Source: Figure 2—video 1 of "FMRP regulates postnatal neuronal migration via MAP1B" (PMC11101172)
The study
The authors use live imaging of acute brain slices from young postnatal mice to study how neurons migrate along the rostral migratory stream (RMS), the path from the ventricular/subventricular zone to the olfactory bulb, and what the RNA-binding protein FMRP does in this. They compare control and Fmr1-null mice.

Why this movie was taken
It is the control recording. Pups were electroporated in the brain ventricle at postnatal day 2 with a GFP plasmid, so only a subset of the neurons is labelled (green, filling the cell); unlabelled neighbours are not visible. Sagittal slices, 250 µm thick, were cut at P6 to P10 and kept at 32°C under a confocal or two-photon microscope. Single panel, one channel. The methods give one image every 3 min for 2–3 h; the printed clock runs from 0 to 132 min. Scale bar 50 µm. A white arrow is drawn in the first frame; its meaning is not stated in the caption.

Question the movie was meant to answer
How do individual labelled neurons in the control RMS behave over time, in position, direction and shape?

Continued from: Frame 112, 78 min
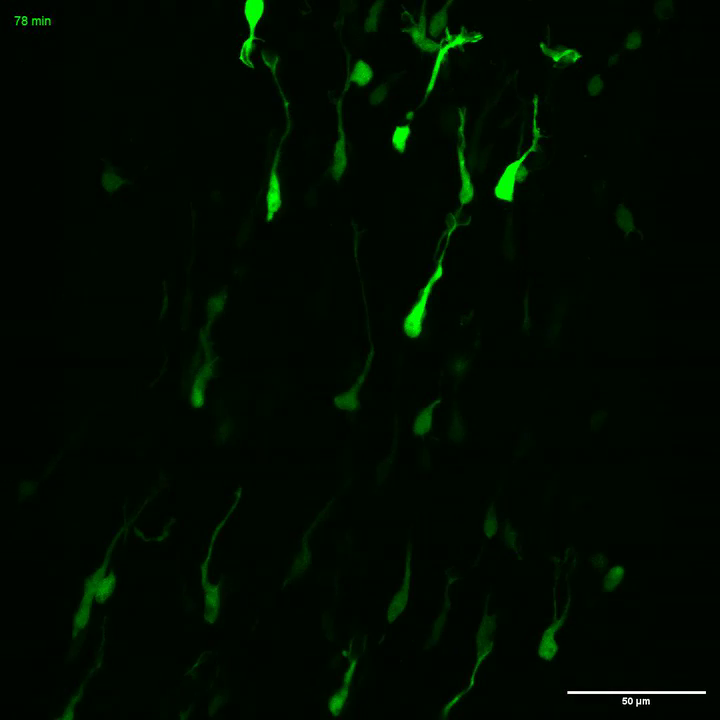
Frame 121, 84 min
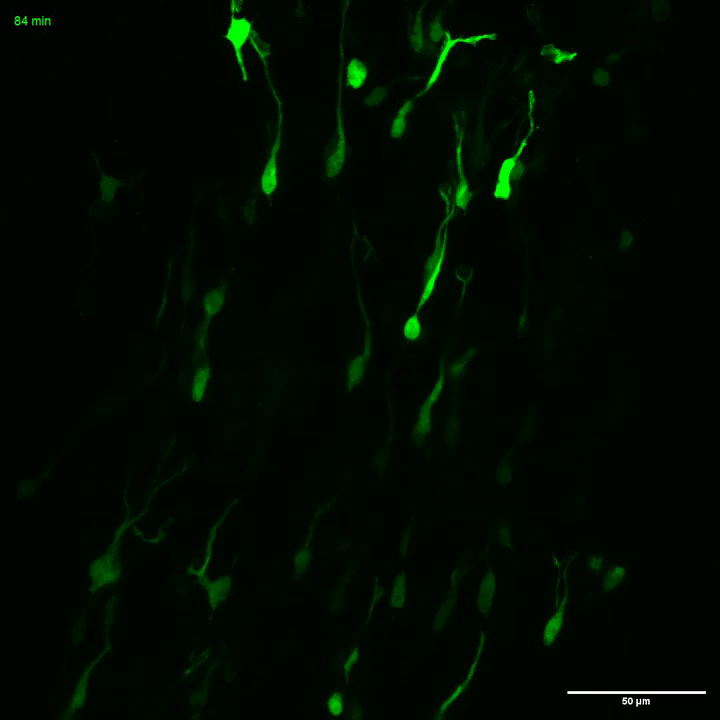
The neurons show that a process can grow or load without its soma following. In the central-pair follower, the neck thins again by 84 min, leaving a swelling about 16 µm ahead of a rounded, stationary soma. A dim neighbour's soma now appears against this process, and their two processes cross beside the leader's rear. The tip that regains about 10 µm there cannot be assigned to either cell. Forward cytoplasmic flow therefore works in the follower, while effective nuclear pulling still probably fails. A neuron entering at the upstream edge of the field loads similarly, its tip gaining about 20 µm. Deeper in the stream, a cup-shaped growth cone advances steadily, about 16 µm in 6 min, ahead of a waiting soma.

Beside the pair, the bead is absorbed into the widening neck, but the soma gains only about 4 µm, as if beginning to enter it. A dim long-process neuron steps about 11 µm towards its nearly fixed tip.

The bright neuron travelling against the stream steps about 9 µm, mostly by 81 min. It passes alongside the left-hand neuron's tip, so opposed migration persists despite close contact.

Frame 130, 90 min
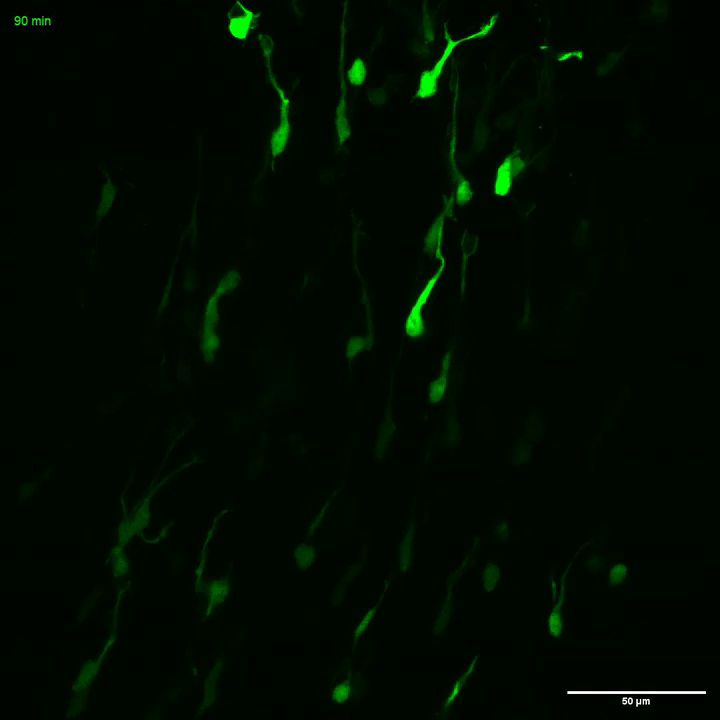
The neuron beside the central pair now completes its delayed nucleokinesis: its soma gains about 6 µm by 87 min, then 12 µm more through the widened neck, while its fork stays nearly fixed. A cup-coned neuron deeper in the stream also waits, then jumps about 10–13 µm after 87 min. In both, early process growth and loading are converted into nuclear movement, probably by forward pulling and rear contraction.

The central-pair follower fails again. Its neck refills without soma movement and its process kinks. The dimmer soma slides about 10 µm alongside that process and ends beneath the forked tip, so at least part of the fork is probably its own. The leader extends about 18 µm with its soma stationary.

The left-hand neuron steps about 15 µm. The neuron opposing the stream withdraws its reversed process and rounds up, so that direction was not stably maintained.

At lower left, several overlapping somata crowd along one track. The foremost advances about 20 µm to the point where the processes fan out, with another soma behind it, so these branches cannot be assigned to a single cell.

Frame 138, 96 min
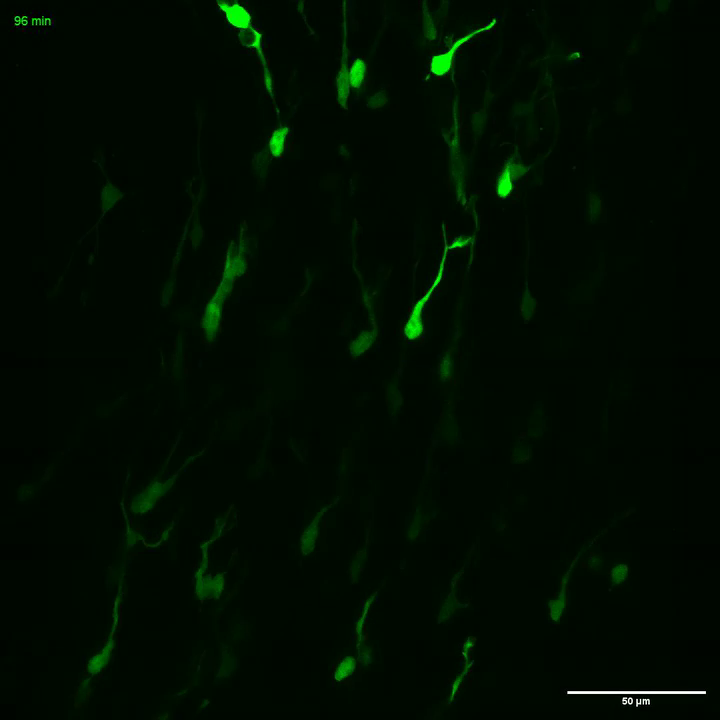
Soma translocation and polarity remodelling continue side by side. The neuron beside the central pair gains another 9 µm, mostly by 93 min, as its fork becomes one process with a nearly fixed tip. A dim long-process neuron waits, then steps about 10 µm after 93 min, drawing alongside a stationary neuron. The left-hand neuron reloads instead: a swelling stands about 20 µm ahead of its compact soma on a thin neck, and its cone cups the rear of the neuron that opposed the stream. That cell now has a bulbward process and shifts about 4 µm forward, so its polarity has reversed.

The central-pair follower stays put while its cup-shaped cone splits into two branches, one touching a neighbour's process. The dim soma has moved past this tip. The leader, whose soma had rested while its process grew, now starts forward too, about 4 µm by 93 min, and the two bodies then overlap along the leader's long process.

At lower left, the foremost bodies advance about 11 µm on two diverging processes and leave another cell at the old branch point. The branching there therefore probably came from several neurons sharing a route.

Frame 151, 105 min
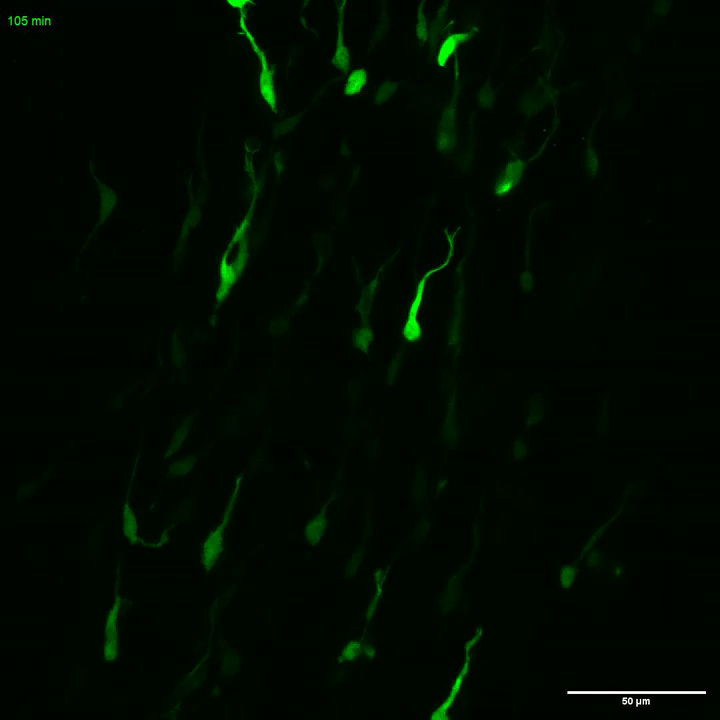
The loaded left-hand neuron now converts its forward swelling into a step. Its soma gains about 3 µm by 99 min and 6 µm by 102 min, then 12 µm more, landing where the swelling stood, so nucleokinesis accelerated as it proceeded. Microtubule pulling and rear contraction probably combined. Behind it, two neurons overlap on one track. A leading process, probably the front one's, extends about 30 µm and opens a cup-shaped cone beside the vacated site, as the rear soma advances about 14 µm. This fits chain migration.

Steps remain unsynchronised: a curved lower-left neuron straightens and jumps about 14 µm only after 102 min, whereas a lower-right neuron moves about 11 µm by 99 min and then nearly pauses.

The central-pair follower simplifies its branched cone and thickens its proximal process, yet its soma still stays put. The leader and the dim soma, still overlapping, move on together by roughly 12–20 µm, so the route ahead is passable.

At lower left, the foremost bodies part into two neurons, each with its own process. The body at the old branch point emerges as a further soma with its own leading process. The apparent branching was thus made by neighbours, not by one cell.

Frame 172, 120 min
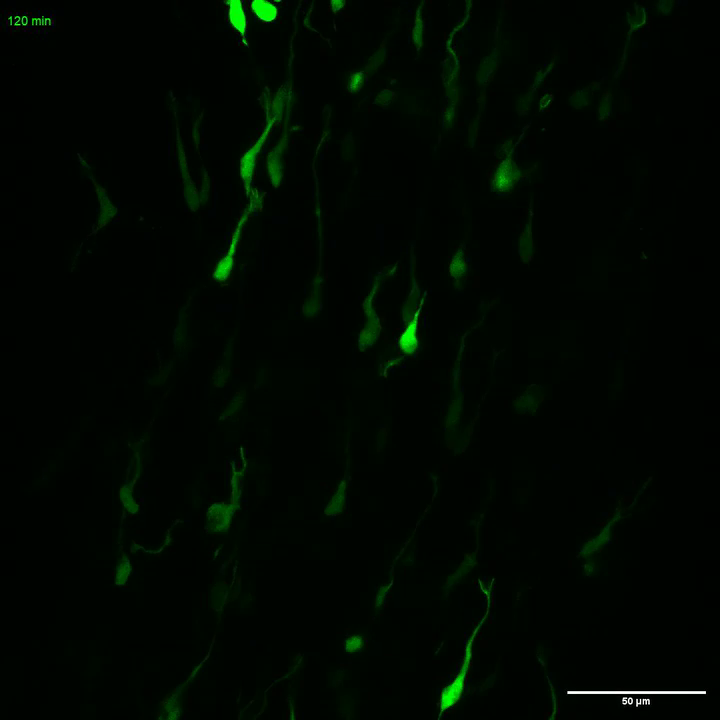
The stalled central-pair follower now dismantles its leading process instead of stepping. The tip withdraws about 20 µm, mostly after 114 min, and the soma drifts back about 4 µm. Between 117 and 120 min a process about 12 µm long with a splayed tip appears at its rear, probably the start of a polarity reversal, although a neighbour's cone could overlap there. A dim neuron passes beside it, so local blockage is unlikely.

The overlapping left-hand bodies separate into two neurons. The front soma glides nearly 30 µm at a fairly steady pace, while the rear soma barely moves and extends a process whose cone meets the front neuron's tail, a likely chain contact.

At lower left, the neuron from the old branch point advances about 9 µm behind its own leading process. The curved branch beside it stays behind, so that branch's owner remains uncertain. The trailing soma advances about 25 µm.

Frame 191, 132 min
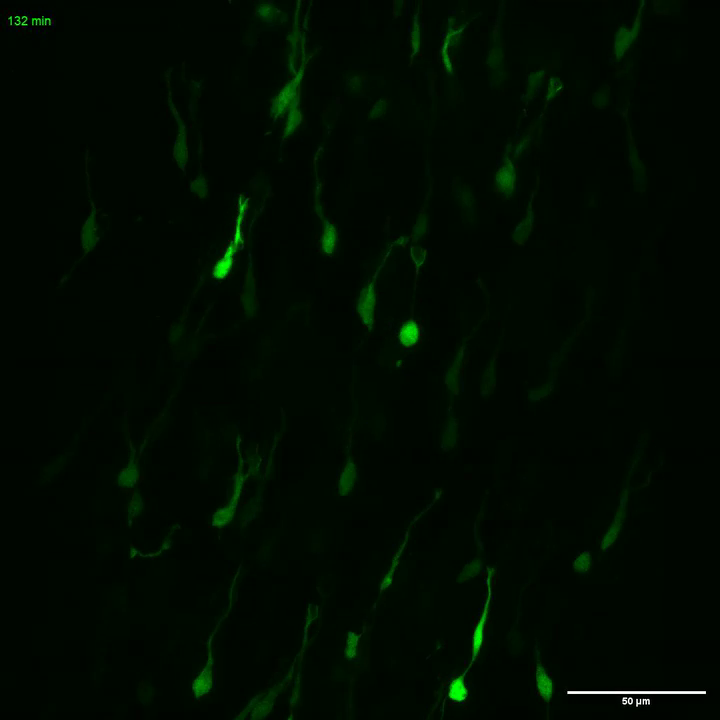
The stalled central-pair follower abandons its reversal and rebuilds a bulbward process. Its rear process curls up by 123 min, leaving only a small bead by 126. From 126 min a cup-shaped growth cone advances on a thin shaft, reaching about 14 µm beyond the earlier tip, while the soma barely moves. My polarity reversal was therefore transient at most. This cell still explores and grows, so the missing step is probably force transmission to its nucleus.

At the stream's outer margin, a dim bipolar neuron does the opposite. Its soma moves about 11 µm against the stream, most of it after 123 min, behind a process that points back toward the ventricle and spreads a cone at 126 min.

The left-hand front neuron glides another 26 µm or so, drawing in its tail, while its rear neighbour stays put and its tip retracts slightly, so their contact is broken. Between these cells and the central pair, a neuron covers about 23 µm, nearly half of it by 123 min.

Near the lower edge, a bright neuron loads: by 132 min a swelling stands about 19 µm ahead of its stationary soma.

At lower left, both somata have left the curved branch, so its owner is probably another cell, out of focus, or it is a detached remnant.

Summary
Young RMS neurons separate exploration from nuclear movement. Growth cones extend, pause and branch. Cytoplasm often collects in a swelling ahead of the soma, which then moves in, probably through microtubule pulling and rear actomyosin contraction; none of these components is labelled.

One neuron completed two such steps, by 18 and 30 min, then glided without distinct swellings, accelerating by 54 min. Two neurons loaded by 60 min stepped by 66 and again by 72 min. Typical steps covered about 8–18 µm, often within 3–6 min. Neighbours paused meanwhile, so timing appears largely cell-intrinsic. A stationary process shifted only about 8 µm in the whole movie, and against the stream, so slice drift is not the cause.

Direction usually followed the leading process, roughly along the arrow. A neuron near the bulbward end advanced against it from 78 min, then reversed polarity by 96 min. A second neuron, at the stream's margin, moved about 11 µm against it from 120 to 132 min. Another bulbward neuron grew a process upstream from 24 min and withdrew it by 54 min. The central-pair follower kept remodelling its process but barely advanced after 66 min. Late in the movie, a left-hand neuron glided about 55 µm in two intervals, by 120 and 132 min.

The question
The movie answers this partly. It clearly shows that individual control neurons alternate pauses with fast soma steps (12–18, 24–30, 60–72 and 84–90 min), sometimes glide (36–54 and 105–132 min), mostly hold a common direction with bends, and occasionally run against it (78–96 and 120–132 min). They change from compact to stretched and back, while growth cones and branches come and go throughout.

It does not give population speeds, pause durations or path straightness, which need tracking of many cells and slices. In another study of RMS slices, control neurons were immobile for about 25% of the time and about 70% moved net toward the bulb (PMC4324876), so pauses and contrary movement are expected in controls. Overlapping cells made some identities uncertain, and 3-min sampling may hide brief pauses. FMRP's role needs the Fmr1-null recording.

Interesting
1. The central-pair follower formed swellings at 48, 72 and 84 min, yet no prompt soma step followed, while dimmer neurons passed. Its leader also rested from about 51 to 90 min while its process changed length, then moved on, so long pauses are not unique to one cell. Nuclear force transmission, perhaps centrosome–nucleus coupling, may fail independently of process growth. I am confident of the stall, not of the mechanism; bright GFP or slice damage could contribute. Labelling centrosome, nucleus and myosin II would test it.

2. A neuron migrated against the stream, then rebuilt its process bulbward by 96 min beside the left-hand neuron's cone. Contact or a guidance cue may correct direction. The reversal is fairly clear, the cause speculative. Tracking many such encounters, or ablating the contacting cone, would test it.

3. A curved process at lower left stays near one place from 0 to 132 min, while several somata pass it. I had assigned it to migrating neurons, probably wrongly. It could be a detached remnant or part of a stationary cell; I cannot tell which. Multicolour labelling, deeper stacks and photobleaching for continuity would decide.

